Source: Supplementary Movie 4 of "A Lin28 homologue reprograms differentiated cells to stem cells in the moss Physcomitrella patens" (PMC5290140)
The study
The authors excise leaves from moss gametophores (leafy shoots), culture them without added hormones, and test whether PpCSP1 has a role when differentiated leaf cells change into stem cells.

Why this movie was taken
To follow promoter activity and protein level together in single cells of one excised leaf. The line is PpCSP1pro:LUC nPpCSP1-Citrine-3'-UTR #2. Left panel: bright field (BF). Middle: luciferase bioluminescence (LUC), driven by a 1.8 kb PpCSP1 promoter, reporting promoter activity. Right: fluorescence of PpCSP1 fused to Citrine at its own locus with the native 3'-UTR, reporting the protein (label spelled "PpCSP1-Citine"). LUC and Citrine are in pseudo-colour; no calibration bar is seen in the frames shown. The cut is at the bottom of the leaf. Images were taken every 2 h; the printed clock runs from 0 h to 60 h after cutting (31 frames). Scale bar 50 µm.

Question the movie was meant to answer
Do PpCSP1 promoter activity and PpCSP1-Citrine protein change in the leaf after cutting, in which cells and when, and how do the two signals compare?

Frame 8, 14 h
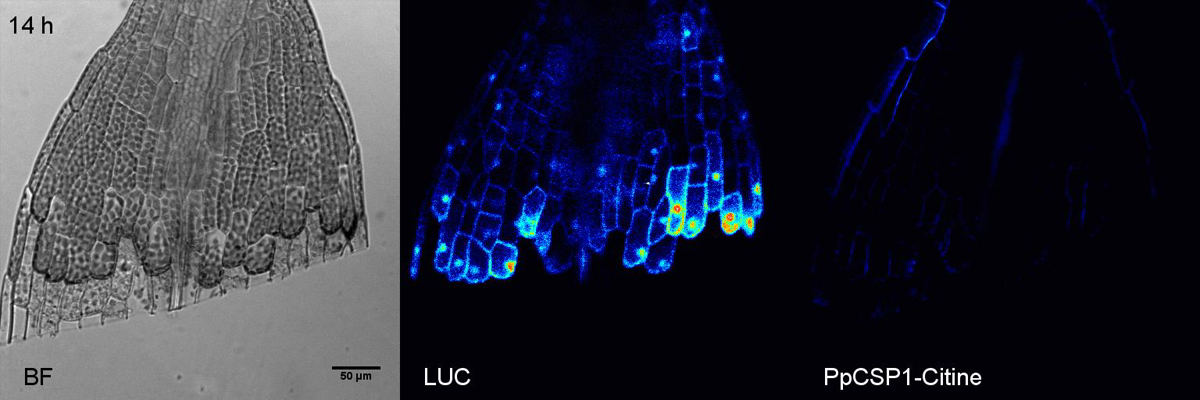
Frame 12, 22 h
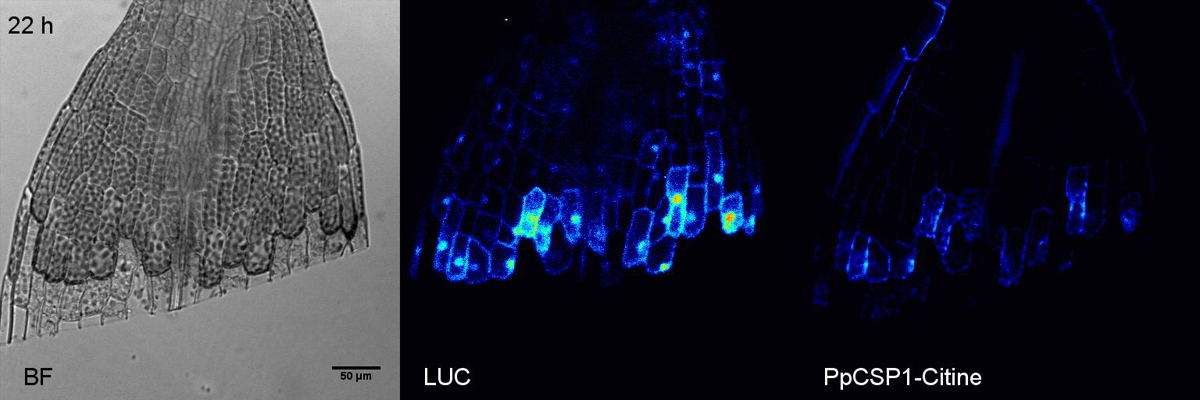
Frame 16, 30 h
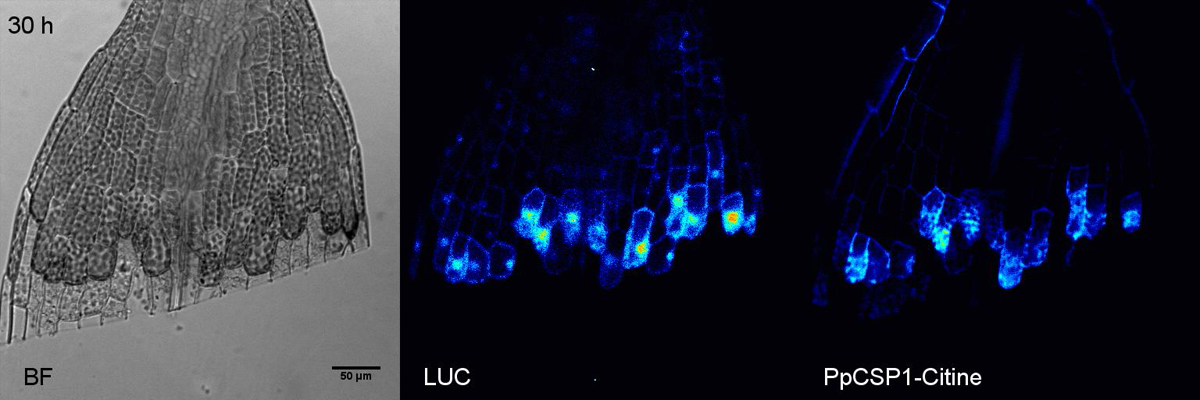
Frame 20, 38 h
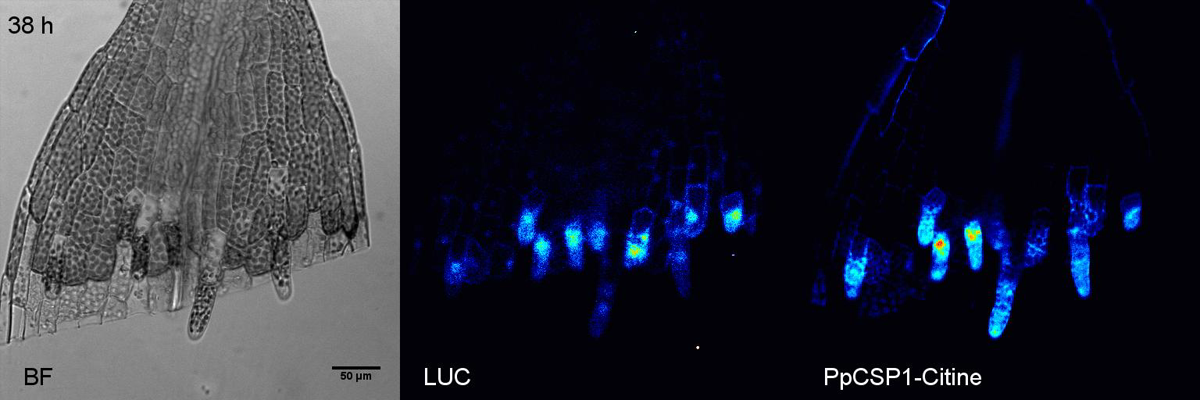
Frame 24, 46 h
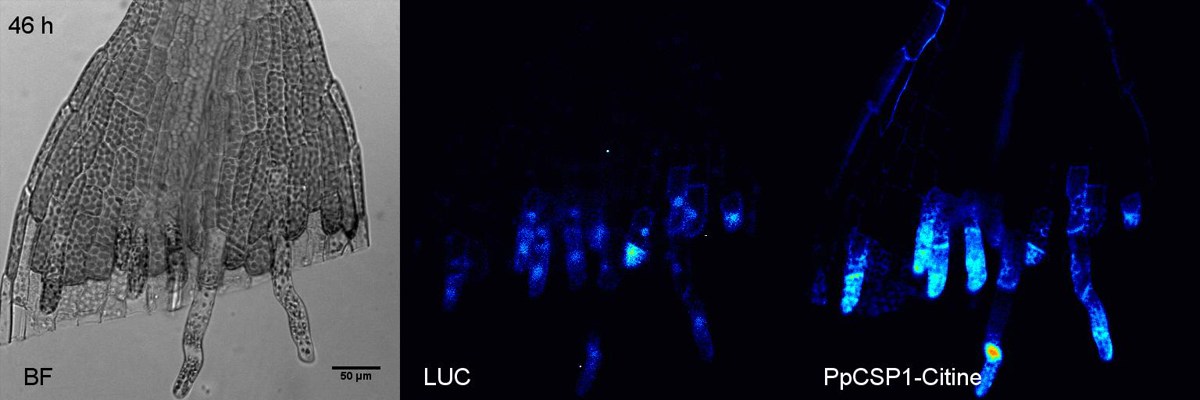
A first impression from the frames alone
PpCSP1 protein narrows from a cluster of edge cells to one winner before that winner grows out. Seen: at 20-24 h several neighbouring edge cells carry Citrine outlines. By 30-36 h one of them has gained signal while the others have faded close to background, and only the gaining cell makes a short filament. The fading cell at the inner end of the cluster appears to be the one with the strongest LUC on that side at 8-12 h, so the early promoter leader is not the winner. The pruning begins before obvious outgrowth there. Established: reprogramming moss leaf cells are known to inhibit their neighbours. Inference: PpCSP1 protein may be an early readout of that competition, with active loss in losing cells. Focus changes or cell death in the fading cells are alternatives.

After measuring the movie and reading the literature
Moss edge cells that fail lose PpCSP1 again
After a moss leaf is cut, four neighbouring edge cells build up the reprogramming protein PpCSP1, but only one keeps gaining it and grows out while its three living neighbours slowly lose it again; the source paper already plots this rise and fall for the same leaf.

The main limit first: nothing in these movies tests whether a winning cell causes its neighbours to fade, and the display is uncalibrated.

When a moss leaf is cut, surviving cells along the wound start turning back into stem cells, and only some finish. In the cluster the first reader chose, four neighbours gain PpCSP1-Citrine from about 14 h. One leads from 16-18 h, peaks at 34 h and grows out; the other three peak at 26-30 h and then fade. The first reader overstated the size: at 36 h the losers still hold 63-78% of their peak. They were also still rising while the winner pulled ahead. The fade starts before the winner protrudes, but its chloroplasts are already clumped at 28-30 h. The inner cell did have the strongest promoter reporter at 8-14 h and did not grow out.

The losers are alive: they keep walls and chloroplast texture. Probable death looks different. In Movie 1 one edge cell loses nearly all Citrine within an hour while its bright-field texture collapses.

Several measurements limit the reading. Fixed outlines of growing cells also lose signal later, to 56-69% of peak by 44 h, so late decline alone does not mark a loser. The midrib reference dips at 44 h. Cell E, which matches a protruding cell in Fig. 2d, had less Citrine at 20 h than five losers, so early protein rank does not predict fate across the leaf. The highest promoter trace in Fig. 2e belongs to a protruding cell.

Promoter signal falls in the fading cells over the same hours, so less synthesis and normal turnover suffice; active loss is not shown. Inhibition by the winner is plausible from isolated pairs. Against its being required, a cell with no directly adjacent protruding cell also fades, as does a Movie 1 cell whose neighbour died. In pairs the fate-dependent inhibition acted along the leaf axis, not side by side.

The source paper states and plots the core result: Citrine in never-protruding edge cells peaks at 24-36 h and then declines with promoter activity. Fig. 2d-f covers this leaf cell by cell and Supplementary Fig. 2 adds two leaves. Loss of early markers in the cell of a pair that fails is in PMC5432521. What is left is a description of one cluster's layout. Low priority.

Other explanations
Autonomous reversion without a neighbour signal: about 50%. For: F and the Movie 1 cell (2 cells); PMC5432521 leaves this alternative open. Against: 93% of single isolated cells reprogram.
Death of losers: under 3% in this cluster. It is a real confounder elsewhere: 1 Movie 1 cell drops 224 to 48 in 1 h with BF SD 18 to 10 (probable death), and 1 similarly abrupt loss in Movie 2 by eye. A, C and D fade over many hours and keep texture.
Focus, bleaching or display scaling as the whole cause: under 5%; W rises while A and D fall in the same frames. They may contribute to later values (midrib dip at 44 h).
Active degradation specific to losers: about 10%; not tested. LUC falls too; nosT cells also seem to fade, by eye only.
Chance in the LUC order: likely enough that no general rule can be drawn (one cluster).

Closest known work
Nearest: PMC5290140 (source; passages, Fig. 2 and Supplementary Fig. 2 opened). Same leaf, same cells, same rise and fall by fate. Left over: only the side-by-side description of one cluster.
PMC5432521 (opened): in isolated pairs both nuclei expand, then the losing one shrinks; in some pairs RM09/RM55 GFP rises in both cells and diminishes in the one without tip growth; ablating the protruded cell induced protrusion of the other. Differs: other markers, isolated cells, inhibition along the leaf axis rather than perpendicular. It names autonomous return as an alternative.
PMC6511839 (passages): suggests reprogrammed cells revert neighbours; reports PpCSP1 RNA varying among cells.
PMC12316476 (abstract only): STEMIN multiome; not on this point.

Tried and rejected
Death in this cluster: rejected by retained texture, with a probable death in Movie 1 as positive control. Drift as the whole cause: rejected, though midrib noise limits late values. Blur from W as all of C's signal: rejected with a core region (peak 117 at 30 h). 'Early Citrine rank predicts fate' as a leaf-wide rule: rejected by cell E. 'Early LUC leader loses' as a leaf-wide rule: rejected by the top protruding trace in Fig. 2e, although in my own sample the three highest at 8 h (H 610, D 494, F 450) are all non-protruding. Cell J dropped: filaments overlie it. Debris and background rises after 50 h ignored; probably light from filaments.

